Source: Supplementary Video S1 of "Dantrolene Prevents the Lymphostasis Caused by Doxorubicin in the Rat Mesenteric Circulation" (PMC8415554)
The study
The authors test how the chemotherapy drug doxorubicin and the ryanodine receptor blocker dantrolene, alone or together, affect lymph vessels of the rat mesentery, in isolated vessels and in living anaesthetised animals.

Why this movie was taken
It is the drug-free control for the in vivo recordings. A loop of mesentery from an anaesthetised 5 to 7-week-old female Sprague-Dawley rat is exposed in a heated (37°C) chamber and bathed in physiological salt solution without drug. A single lymph vessel is filmed by high-speed transmitted-light microscopy; no fluorescent marker is described. Cells carried in the lymph are tracked by software to estimate velocity, and vessel diameter is tracked as well. Single panel. Capture was at 300 frames per second; playback speed, scale and the distal and proximal ends in the frame are not given. Whether it was filmed before or after a control saline infusion is not stated.

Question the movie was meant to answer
How do the cells in the lymph, and the vessel itself, move over time without drug?

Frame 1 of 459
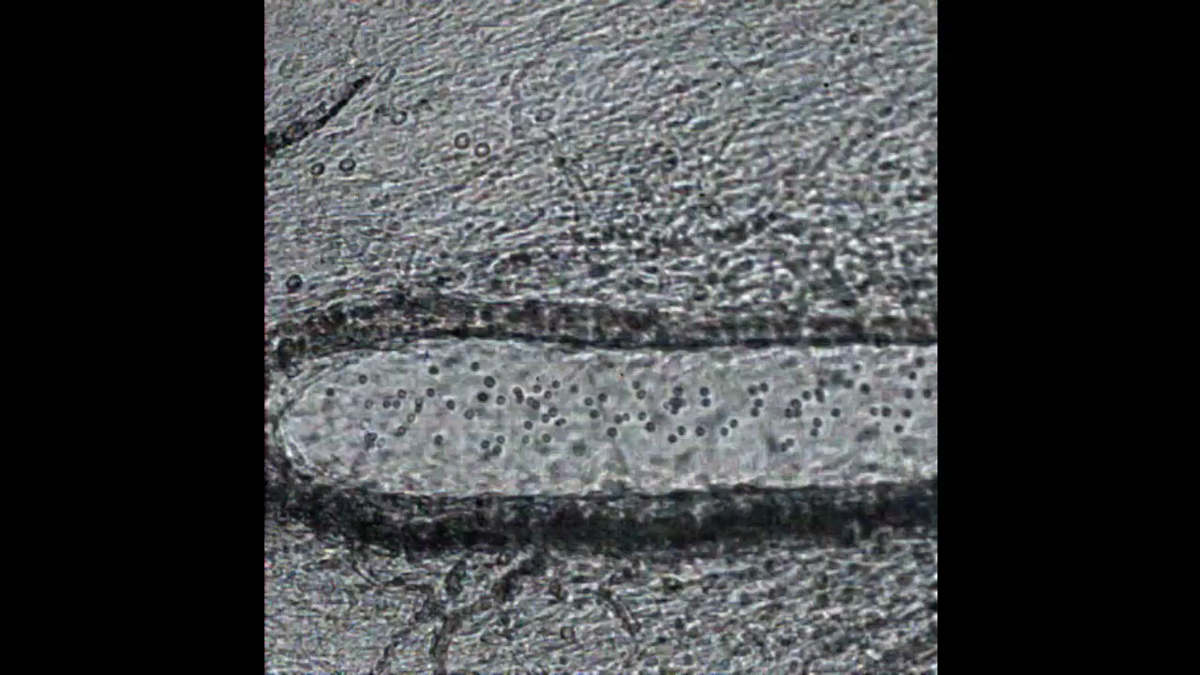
A collecting lymph vessel crosses the mesentery, carrying lymph drained from the gut wall together with immune cells, which need no dye because they refract light differently from the lymph. In other studies of rat mesentery, such vessels are chains of pumping segments, lymphangions, separated by one-way valves. Lymphatic muscle depolarises spontaneously, calcium enters and is released from internal stores, the wall squeezes, and the valves turn that squeeze into net forward flow. Ryanodine receptors are one store-release route, which is why the study pairs doxorubicin with dantrolene; this drug-free vessel shows how wall and lymph move without either.

At this moment the lumen is open and filled, with dozens of separate round cells, most likely lymphocytes, spread along it. They are sparser near the lower wall, which may reflect the streamlines they entered on. The lumen closes to a rounded end on the left, probably at a valve or the junction with the next lymphangion, though no leaflets can be made out clearly. The dark bands alongside probably combine wall with adjacent tissue or small blood vessels. One frame cannot tell whether the vessel is relaxed or partway through a contraction, nor which way the lymph is moving.

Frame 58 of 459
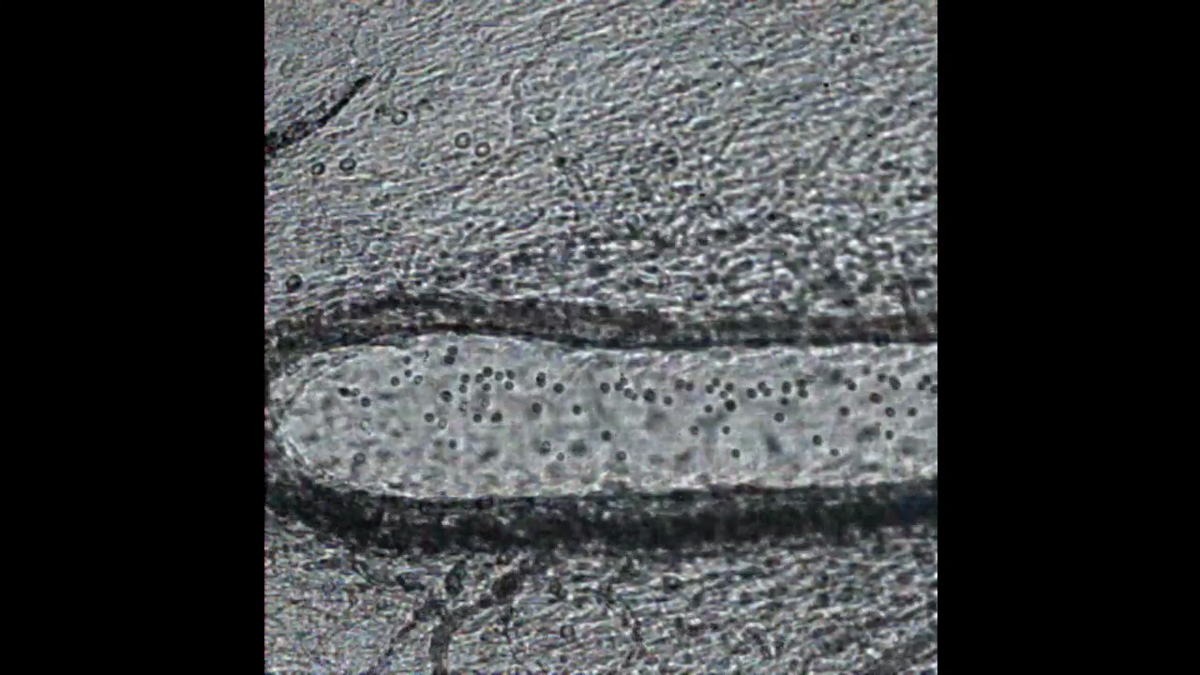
The lymph first streams and only then oscillates. Over roughly the first third of the interval cells are swept away from the rounded end by about five lumen widths, at up to half a width per frame, while fresh cells enter through that end. The flow then dies down and a recognisable group of cells drifts a little further out, nearly stalls, reverses and almost regains its earlier arrangement. So the early stream gives real net transport and the later swing gives almost none. Cells nearer the mid-lumen swing further than a pair close to the upper wall, as expected when viscous drag slows lymph at the wall and cells are carried passively.

Near the rounded end the lumen widens by about 5% during the stream and then holds its width, while the rest of the vessel hardly changes. This looks like the end of filling, with lymph arriving from beyond that end. No local contraction drives the later reversal; pressure changes from neighbouring lymphangions, or from breathing or gut movement, are more likely.

Cells close to the rounded end move nearly as freely as those further along, so the "closed" end in my first note is not sealed. If a valve sits there it is open in both directions for now, as lymphatic valves at rest often are (PMC6650476).

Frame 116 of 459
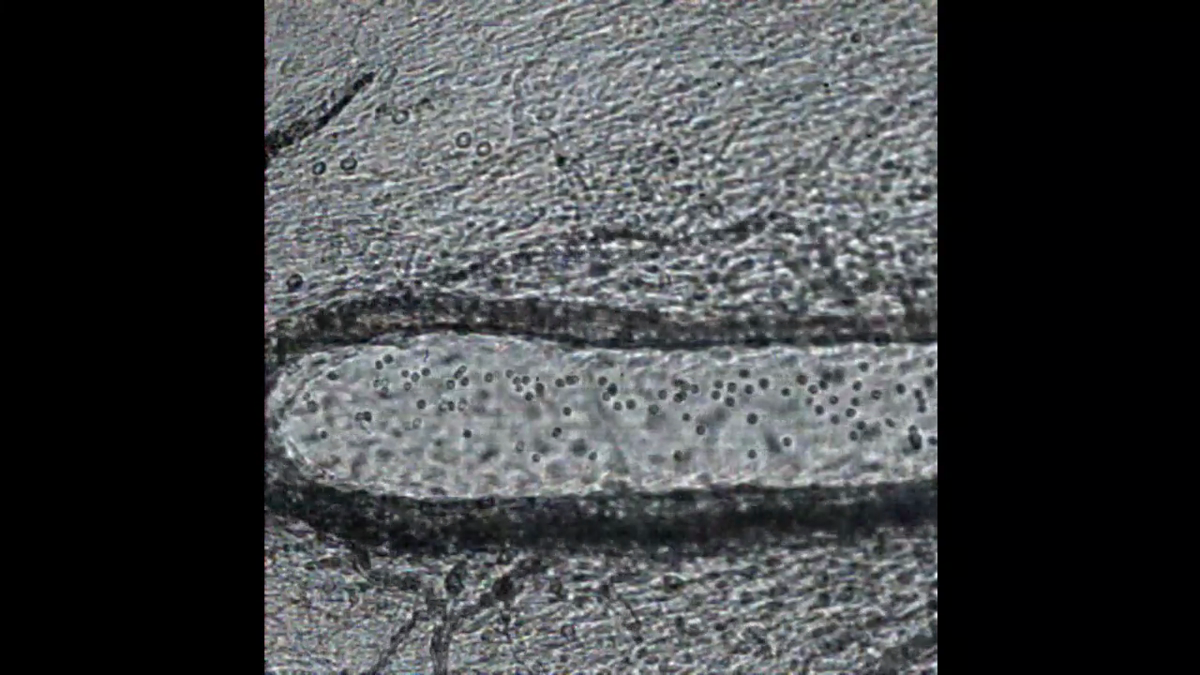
The lymph swings again, but this time the return stroke is larger than the outward one, so the cells end nearer the rounded end than they began. They first drift away from that end, slowing until they turn, then move back faster, past their starting positions. They almost halt and creep further the same way. Net displacement is a little under half the lumen's width, still without telling us which direction is forward.

A pair just under the upper wall shows the shear: the cell further from the wall leads on the outward stroke and again, in the opposite direction, on the return. That fits passive carriage in viscous, laminar lymph, rather than cells crawling.

The wall barely moves, so the drive still probably lies outside this segment. Any valve at the rounded end is not stopping this flow, which supports that end being open. Beside the upper wall, a thin thread becomes more continuous, probably a capillary with passing red cells.

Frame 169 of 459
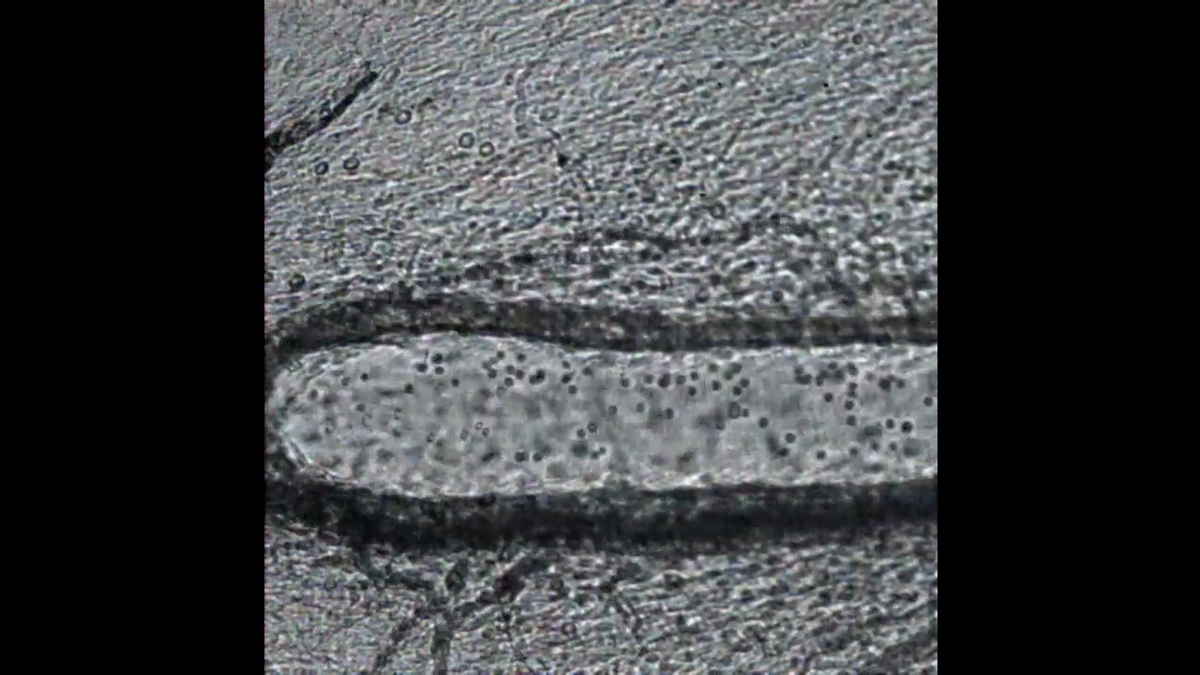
The vessel leaves its quiet shuttling and begins a strong stroke. At first cells in the lower half of the lumen creep slightly further toward the rounded end, turn, are carried away from it by roughly a third of the lumen's width, then drift back more slowly. Late in the interval, from about frame 156, this return stops abruptly and lymph surges away from the rounded end, reaching about a lumen's width per frame within five or six frames. That is why the arrangement of cells is no longer recognisable by the end.

The wall responds in two phases. Around frames 159 to 165 the part near the rounded end is stretched about 3-4% wider, while the rest keeps its width. Then, from about frame 167, the whole visible segment starts to narrow, slightly so far. The surge thus begins before this wall moves, so it was probably started by a lymphangion beyond the rounded end, whose lymph fills and stretches this segment; the narrowing that follows is probably this segment's own muscle beginning to contract. Stretch is a known trigger of lymphatic contraction in other vessels, but the order seen here does not prove it is the trigger.

A few blurred smudges in the lumen hold their places while sharp cells pass them, so the lymph moves relative to the vessel. The thread beside the upper wall breaks up, fills and breaks up again, strengthening the case for a capillary carrying trains of red cells separated by plasma.

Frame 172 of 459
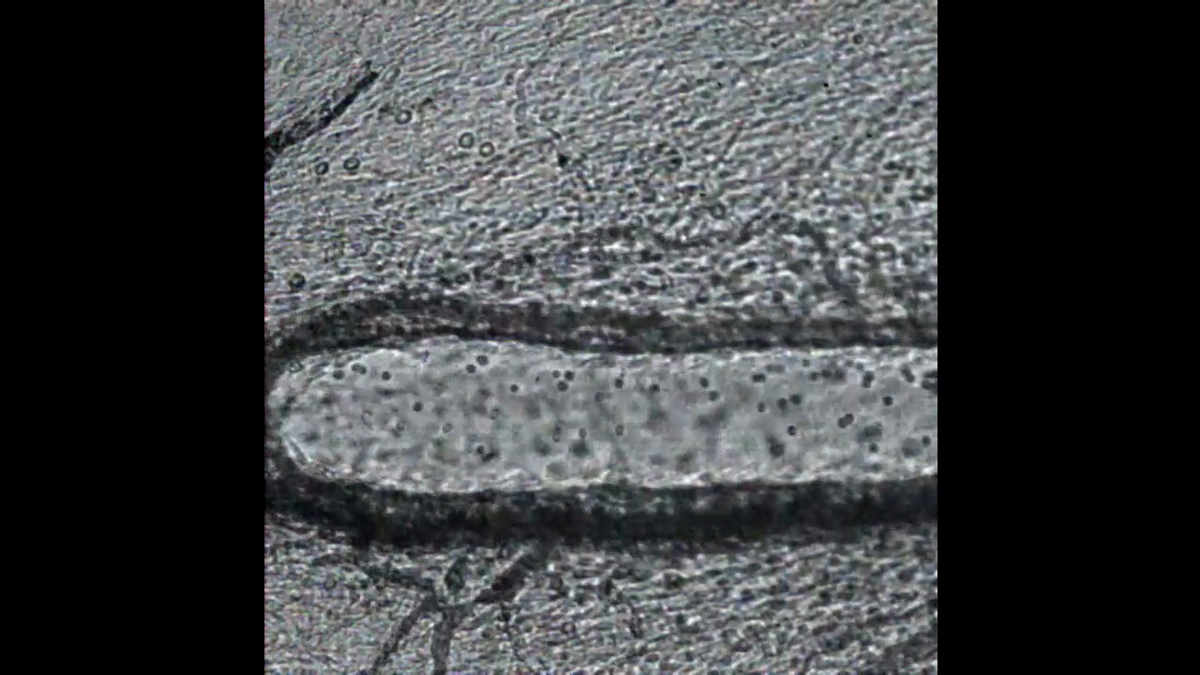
This segment is contracting: both walls draw inward and the lumen narrows by about 5% in only three frames along most of the visible length. Lymph streams away from the rounded end at roughly a lumen's width per frame, far faster than in the earlier swings. The cells rearrange completely at each step because most move further than the gap between neighbours, so individual pace is hard to read.

The narrowing proceeds smoothly from frame to frame, which argues against a gap in the recording. It also begins at nearly the same moment at both ends of the view, so the muscle here is activated almost together, or by a wave too fast to resolve. Contraction adds to a flow already running before the wall moved, so a push from a lymphangion beyond the rounded end probably continues as well. The blurred smudges hold their places, so the lymph is moving rather than the whole vessel.

The thread above the vessel becomes continuous and can be traced curving down to the dark upper band, supporting a red-cell-filled capillary and suggesting that this band includes a blood vessel.

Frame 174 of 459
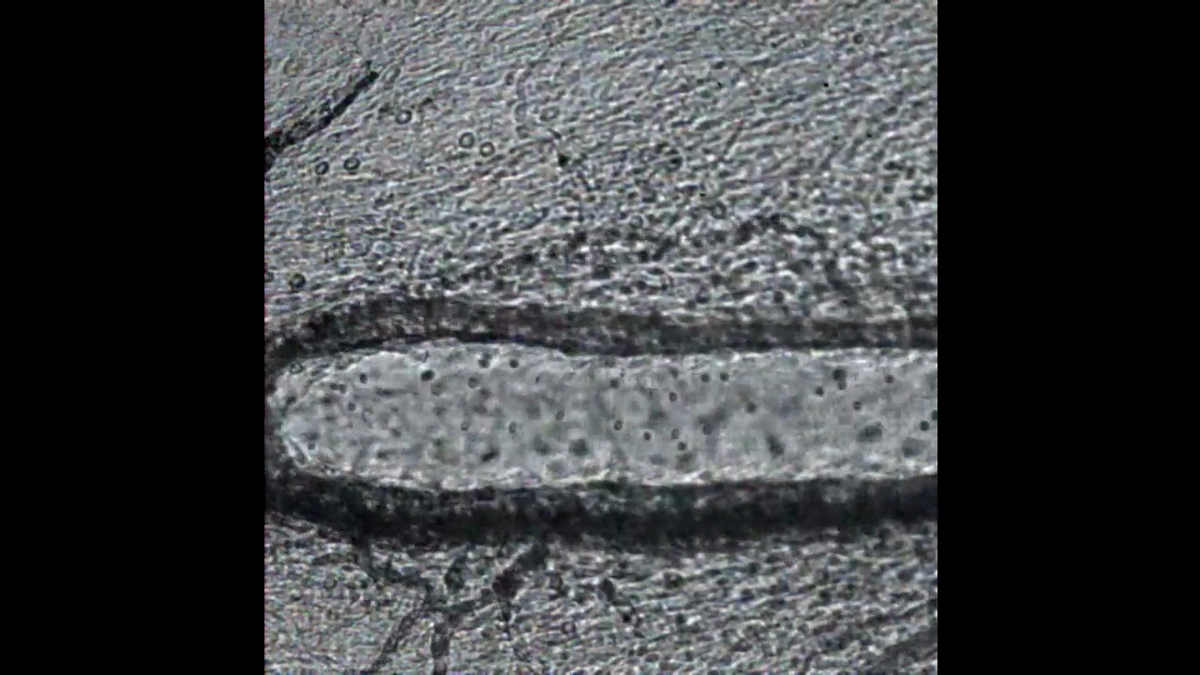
The contraction deepens and lymph surges away from the rounded end. Three faint, outlined cells near mid-lumen keep their spacing and shape as a group and advance about three-tenths of the lumen's width per step. They are the slow fraction: the darker cells rearrange too much to match securely, but their overall shift suggests more than a lumen's width per step. The faint cells therefore probably ride close to the front or back wall, where viscous lymph is slowed. The orderly advance makes a gap in the recording unnecessary.

The lumen loses a few more per cent of its width along the whole view and is now about 10-12% narrower near the rounded end than at rest. Both walls move in together, as expected of circular muscle shortening around the vessel. Because the surge was under way before the wall moved, lymph is probably also being pushed through the rounded end by an upstream lymphangion. Whether this is the vessel's forward direction remains unproven.

The thread above the vessel becomes beaded again, and dark clumps shift in the small branches below, consistent with red cells passing through blood microvessels.

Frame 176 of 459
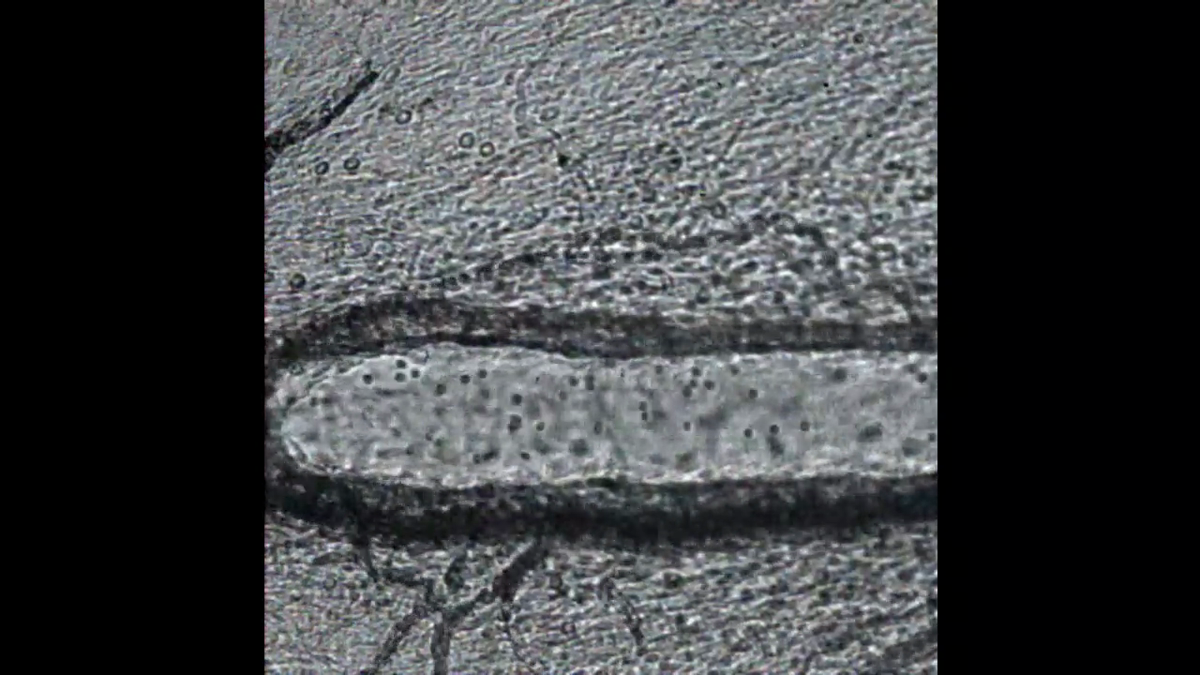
Contraction and surge continue together. A row of three dark cells toward the open end, slightly below mid-lumen, keeps its spacing and advances about two-fifths of the lumen's width per step over two nearly equal steps. It does not show the top speed: a large dark cell that enters from the rounded end at mid-lumen appears to advance about a lumen's width in the last step, two to three times as far. Shear across the depth of the vessel is therefore strong, and the row probably rides near the front or back wall.

New sharp cells appear just inside the rounded end as others move on, strengthening the case that lymph enters through it. Near-wall cells remain hard to match.

The wall squeezes a little further at each step, leaving the lumen about 15% narrower near the rounded end and about 10% narrower elsewhere. Since lymph still enters at that end while this segment is emptying, an upstream lymphangion is probably contracting too. The branches below refill in patches, as expected for red cells passing through capillaries.

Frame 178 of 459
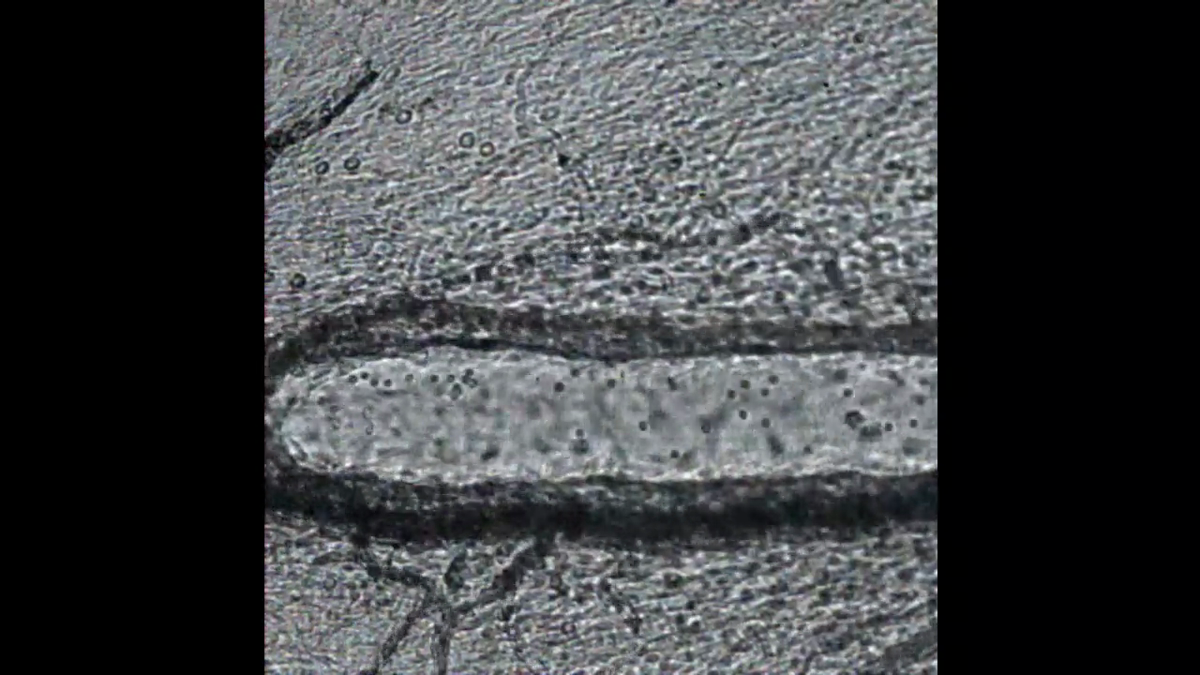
The surge is at or near its peak while the muscle goes on shortening. The row of three dark cells followed earlier covers a little under half the lumen's width per step. The fastest visible cell, the large dark one at mid-lumen, covers well over a lumen's width in each step, and its last step is the longest, with smaller cells beside it. Part of its gain may come from place rather than time: as it travels, it passes lymph that the narrowing wall has added behind it.

Behind it, mid-lumen near the rounded end loses most of its sharp cells, while a loose file now lies beneath the upper wall. The incoming lymph is therefore unevenly loaded or layered in depth; cells may enter along upper streamlines, or others may be out of focus. Cells in this file cannot be matched securely between steps, so it does not yet show slower near-wall flow.

The lumen is now about 20% narrower than at rest near the rounded end and 11-17% narrower over most of the remaining view. This segment is ejecting lymph as well as passing on what enters. The capillary above breaks into separate dark clumps, consistent with uneven red-cell traffic.

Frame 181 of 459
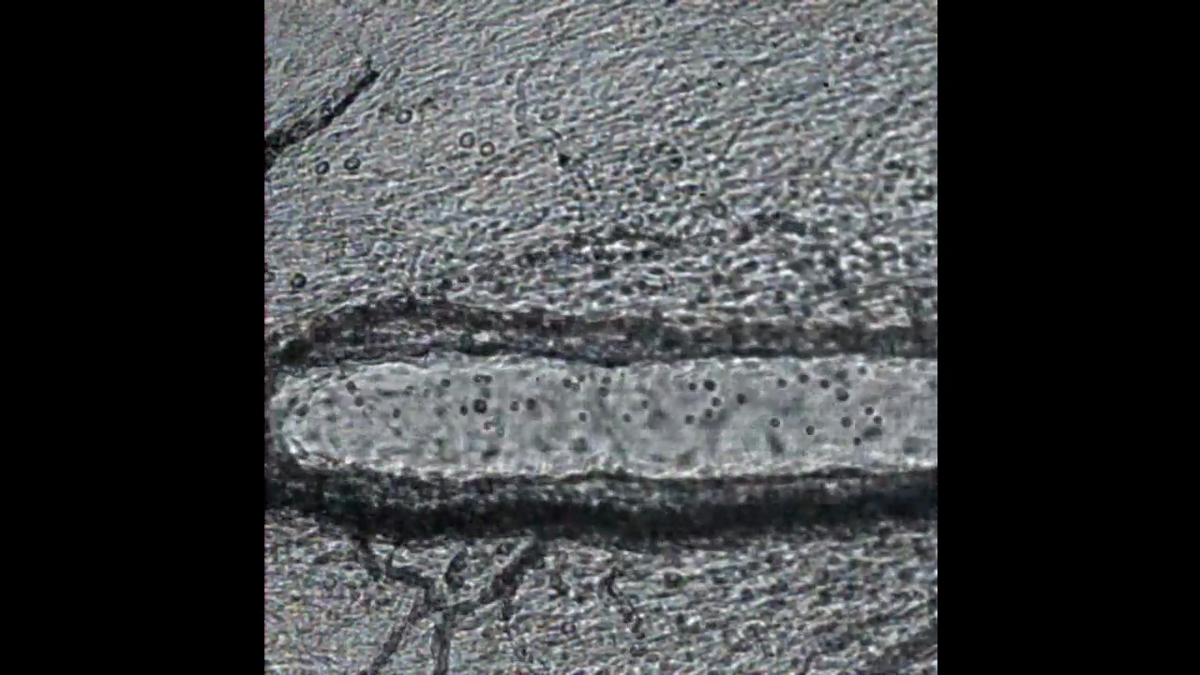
The surge has begun to slow although the wall is still closing in. In the last step a distinctively large, dark cell with two smaller cells ahead of it advances away from the rounded end by about nine-tenths of the lumen's width, less than the fastest cell covered at the peak. Other cells show a similar pace, falling from step to step. The earlier row looked slower only because it rode near the front or back wall.

The mid-lumen near the rounded end, nearly empty of sharp cells a moment ago, fills again, while the file beneath the upper wall breaks up. Lymph therefore arrives in unevenly loaded parcels, and cells are not confined to upper streamlines. The fixed smudges stay put, so this is flow inside the vessel.

The squeeze is now plain: the lumen is about a quarter narrower than at rest near the rounded end and 14-20% narrower over much of the rest, and the upper wall pulls away from the dark band beside it. Flow fading while this muscle still shortens suggests that the push from beyond the rounded end, which started first, is ending first.

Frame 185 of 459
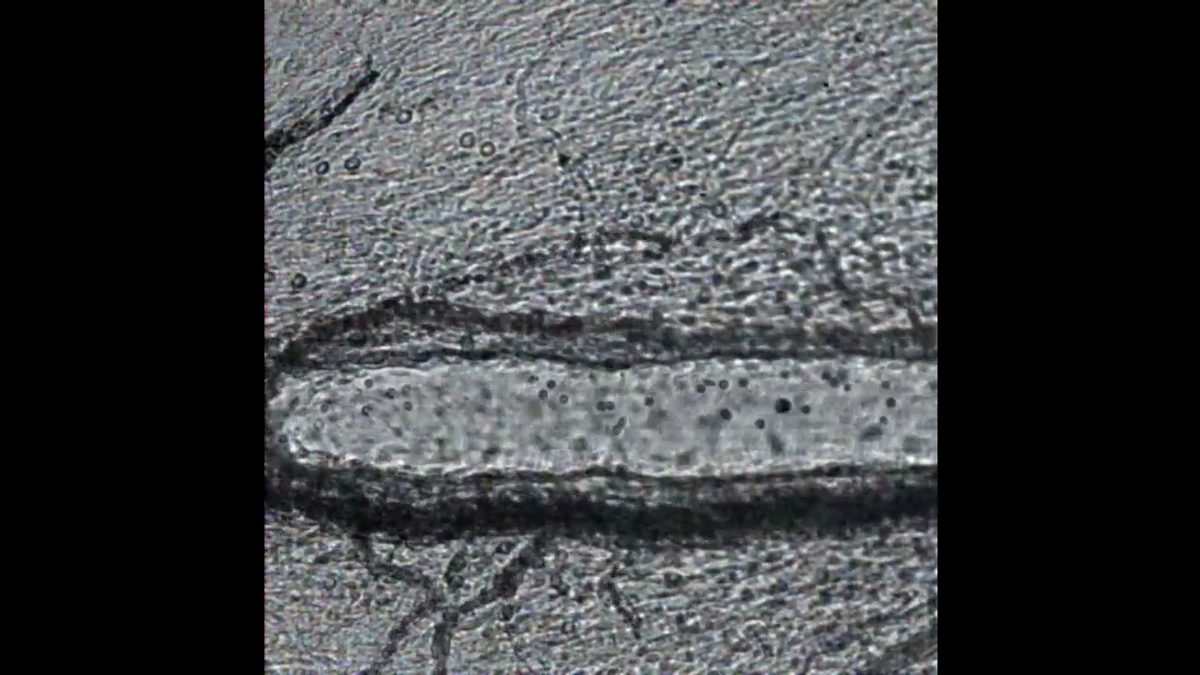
Lymph is slowing but still flows away from the rounded end, and the muscle continues to shorten. The large dark cell and its companions can be followed across the segment: the cell advances about nine-tenths of the lumen's width in the first step, slightly less in the next, then just over half and finally under half.

Shear is measurable within the surge. A pair just beneath the upper wall moves about two-thirds as far as a pair closer to mid-lumen in the last step, and both are slowing. A paler, elongated cell near mid-lumen covers less than half the large cell's distance overall, so it probably rides nearer the front or back wall. Its changing outline may be tumbling in sheared lymph.

The lumen narrows by several more per cent and is now about 30% narrower than at rest near the rounded end, with the upper wall standing clear of the dark band. The wall's inward pace is also easing, so ejection from this segment and inflow from an upstream lymphangion are probably fading together as the beat nears its end.

